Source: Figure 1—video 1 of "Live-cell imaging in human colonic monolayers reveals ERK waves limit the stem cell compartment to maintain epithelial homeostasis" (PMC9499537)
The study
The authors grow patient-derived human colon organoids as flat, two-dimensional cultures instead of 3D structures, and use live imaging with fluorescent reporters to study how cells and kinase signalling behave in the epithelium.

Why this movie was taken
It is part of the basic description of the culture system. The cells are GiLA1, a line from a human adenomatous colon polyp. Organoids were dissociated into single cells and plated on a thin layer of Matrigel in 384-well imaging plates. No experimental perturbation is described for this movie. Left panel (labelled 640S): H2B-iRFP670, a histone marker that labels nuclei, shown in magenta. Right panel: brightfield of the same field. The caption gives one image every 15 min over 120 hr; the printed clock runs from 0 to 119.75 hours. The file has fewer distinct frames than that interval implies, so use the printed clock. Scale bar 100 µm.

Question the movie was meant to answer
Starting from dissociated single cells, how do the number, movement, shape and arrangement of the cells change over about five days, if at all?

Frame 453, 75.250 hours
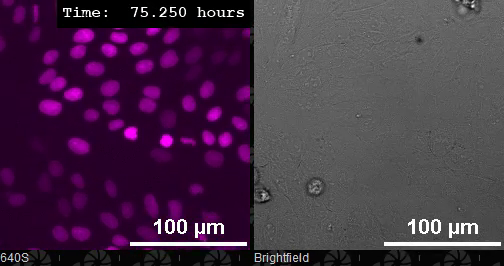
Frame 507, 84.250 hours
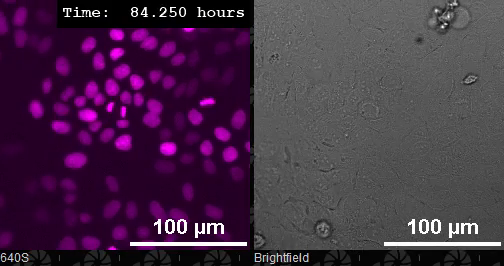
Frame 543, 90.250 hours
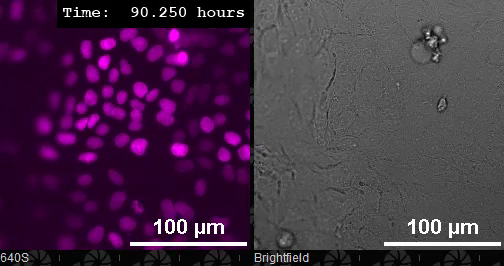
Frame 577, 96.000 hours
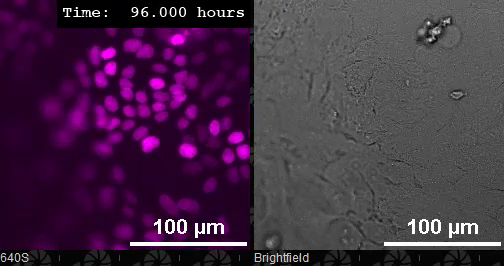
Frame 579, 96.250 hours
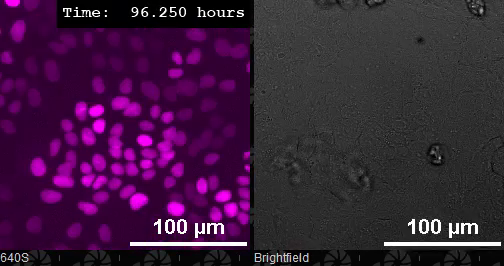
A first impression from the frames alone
Sister nuclei that drift back together precede multipolar mitosis about a cell cycle later. Seen: three times (about 93-95, 101-103 and 111-113 h) two large touching nuclei gave one X-, branched or Y-shaped chromatin figure and then three or four compact masses. The first pair stays visibly apposed from about 75 to 92 h. By the earlier notes, two pairs trace back to ordinary bipolar anaphases (65 and 73 h). Brightfield showed one outline for the second figure and three lobes for the third. Known: failed or reversed cytokinesis gives binucleate cells with extra centrosomes, which can divide on multipolar spindles. Inference: unperturbed adenoma cells may repeatedly fail cytokinesis late, making sister reunion a visible predictor of multipolarity. The products seen to 119.75 h did not collapse, so altered genomes might persist. Membranes and spindles are unlabelled.

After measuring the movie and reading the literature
Two-nucleus colon polyp cells divide several ways
In one movie of untreated human colon-polyp cells, all three multi-way divisions seen began as two neighbouring nuclei, and in two of the three those nuclei were sisters from an ordinary two-way division 28-39 hours earlier, as expected when a cell fails to finish dividing.

What could not be tested comes first. The movie has no membrane, spindle or centrosome marker, no unimaged control, and too few followed sister pairs. It can show where the nuclei came from, but not why they shared a division.

A cell that separates its chromosomes but fails to split its body keeps two nuclei and extra spindle poles, and may next divide three or four ways. The movie fits this. Multipolar figures formed from two nuclei in 3 of 3 cases, near 93, 102 and 112 h: both nuclei condensed within the same frame interval, made one X, branched or Y figure, and split into four, three (possibly four) and three masses. In the first two the histone signal at condensation equals the two nuclei together; it then falls by about 20%, partly through saturation and thresholding. In the third, saturation makes the sum unusable, though both nuclei vanish as the Y appears.

Sister origin was seen in 2 of 3, from bipolar anaphases near 65 and 73 h. The other pair was lost under the clock label. "Drifting back" is overstated: clear, lasting merging was measured in 1 of 3. The first pair moved only from about 17 to 13-15 µm as the gap filled; the third kept a gap through frame 575.

Comparisons limit the predictor. Of three sister pairs that stayed close and were followed to division, two became multipolar and one divided as two ordinary cells. Two large bright sisters that stayed apart also divided in two. Late in the movie there were 4 clear bipolar divisions beside 3 multipolar, counted by eye. None of 3 other movies showed the sequence, and most are too short.

Failed or reversed cytokinesis is the likeliest cause. Fusion of complete cells remains possible, especially for the second and third pairs. The seeding medium contains a ROCK inhibitor for the first day; the two seen births come much later. Light damage is untested.

The source paper shows a tripolar figure and counts abnormal mitoses under induced KRAS, with a nonzero uninduced baseline, but I found no tracing to paired nuclei. Figure 1E, from this movie, does not mention them. The nearest paper opened, on colorectal organoids, already shows multipolar division after genome doubling, and another states that cytokinesis failure often precedes it. What is added is two directly traced cells in an untreated adenoma sheet, a new instance of a known route, not a demonstrated predictor.

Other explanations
(a) Two adjacent cells dividing side by side: about 7%. Against: one joined X, branched or Y figure, and three products in event 3; J sisters show what neighbouring separate divisions look like. For: event 1 gives four masses, event 2 possibly four.
(b) Fusion of complete cells rather than failed cytokinesis: about 15%; most plausible for pair 2 and for P3, whose gap lasted. H2B cannot distinguish it.
(c) ROCK inhibitor: seeding medium holds 10 µM Y27632 for 24 h, and ROCK inhibition causes cytokinesis failure (PMC10185344 abstract). The two seen births are about 40 h or more after the stated removal if seeding was near clock zero; direct action about 7%. An earlier tetraploid ancestor under the drug is possible; P3's mother nucleus was very large.
(d) Light damage from long imaging: about 10% as a contributor, untested.
(e) Large genome alone: M sisters argue weakly against (2 of 2 bipolar).
(f) Focus or splice artefact: rejected; no duplicate kept frames and the 577/579 jump is in none of the events.

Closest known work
NEAREST OPENED: PMC8346364 (passages), live-imaged and sequenced patient colorectal organoids: a tripolar division after re-replication gave three daughters with genome-wide gains and losses; after mitotic slippage 3 of 12 next divisions were multipolar; a binucleated cell was followed. Same: human colon neoplasia, live lineage, genome-doubled precursor. Left as new: in 2 cells, the two nuclei are seen to be born as sisters of a completed bipolar anaphase, in an adenoma line as a flat sheet.
PMC13325660 (passages): states multipolar mitoses are often preceded by cytokinesis failure, and that failure and fusion of daughters does not guarantee multipolarity, citing glioblastoma work (Telentschak 2015, not opened). This is the general rule and leaves little new in mechanism.
PMC5702049 (passages): Apc Min/Min mouse organoids often show multipolar spindles, and Apc mutant sisters separate less; the two are not connected in the passages read.
PMC4891019 and PMC5355243 (abstracts only): asbestos causes cytokinesis regression or failure, then multipolar or bipolar division of binucleate cells. Same sequence, induced.
PMC5438690 (abstract only): binucleate cells in tumour spheroids.

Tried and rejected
Automatic detector of condensed chromatin: 405 candidate clusters, mostly interphase nuclei moving in; replaced by full-field sheets. Control tracks D, O and Q dropped because markers leave the nuclei late on; H stayed about 18-26 µm apart and was not followed to its next division. One tracking run returned nothing. Pair A trough values go out of range at the image edge and were discarded. Pair 2 ancestry lost under the clock label. Persistence of products to 119.75 h not verified: event 1 products followed only to about frame 641, two clearly separate, two crowded. Predictor statistics not computed: no unbiased list of sister pairs.

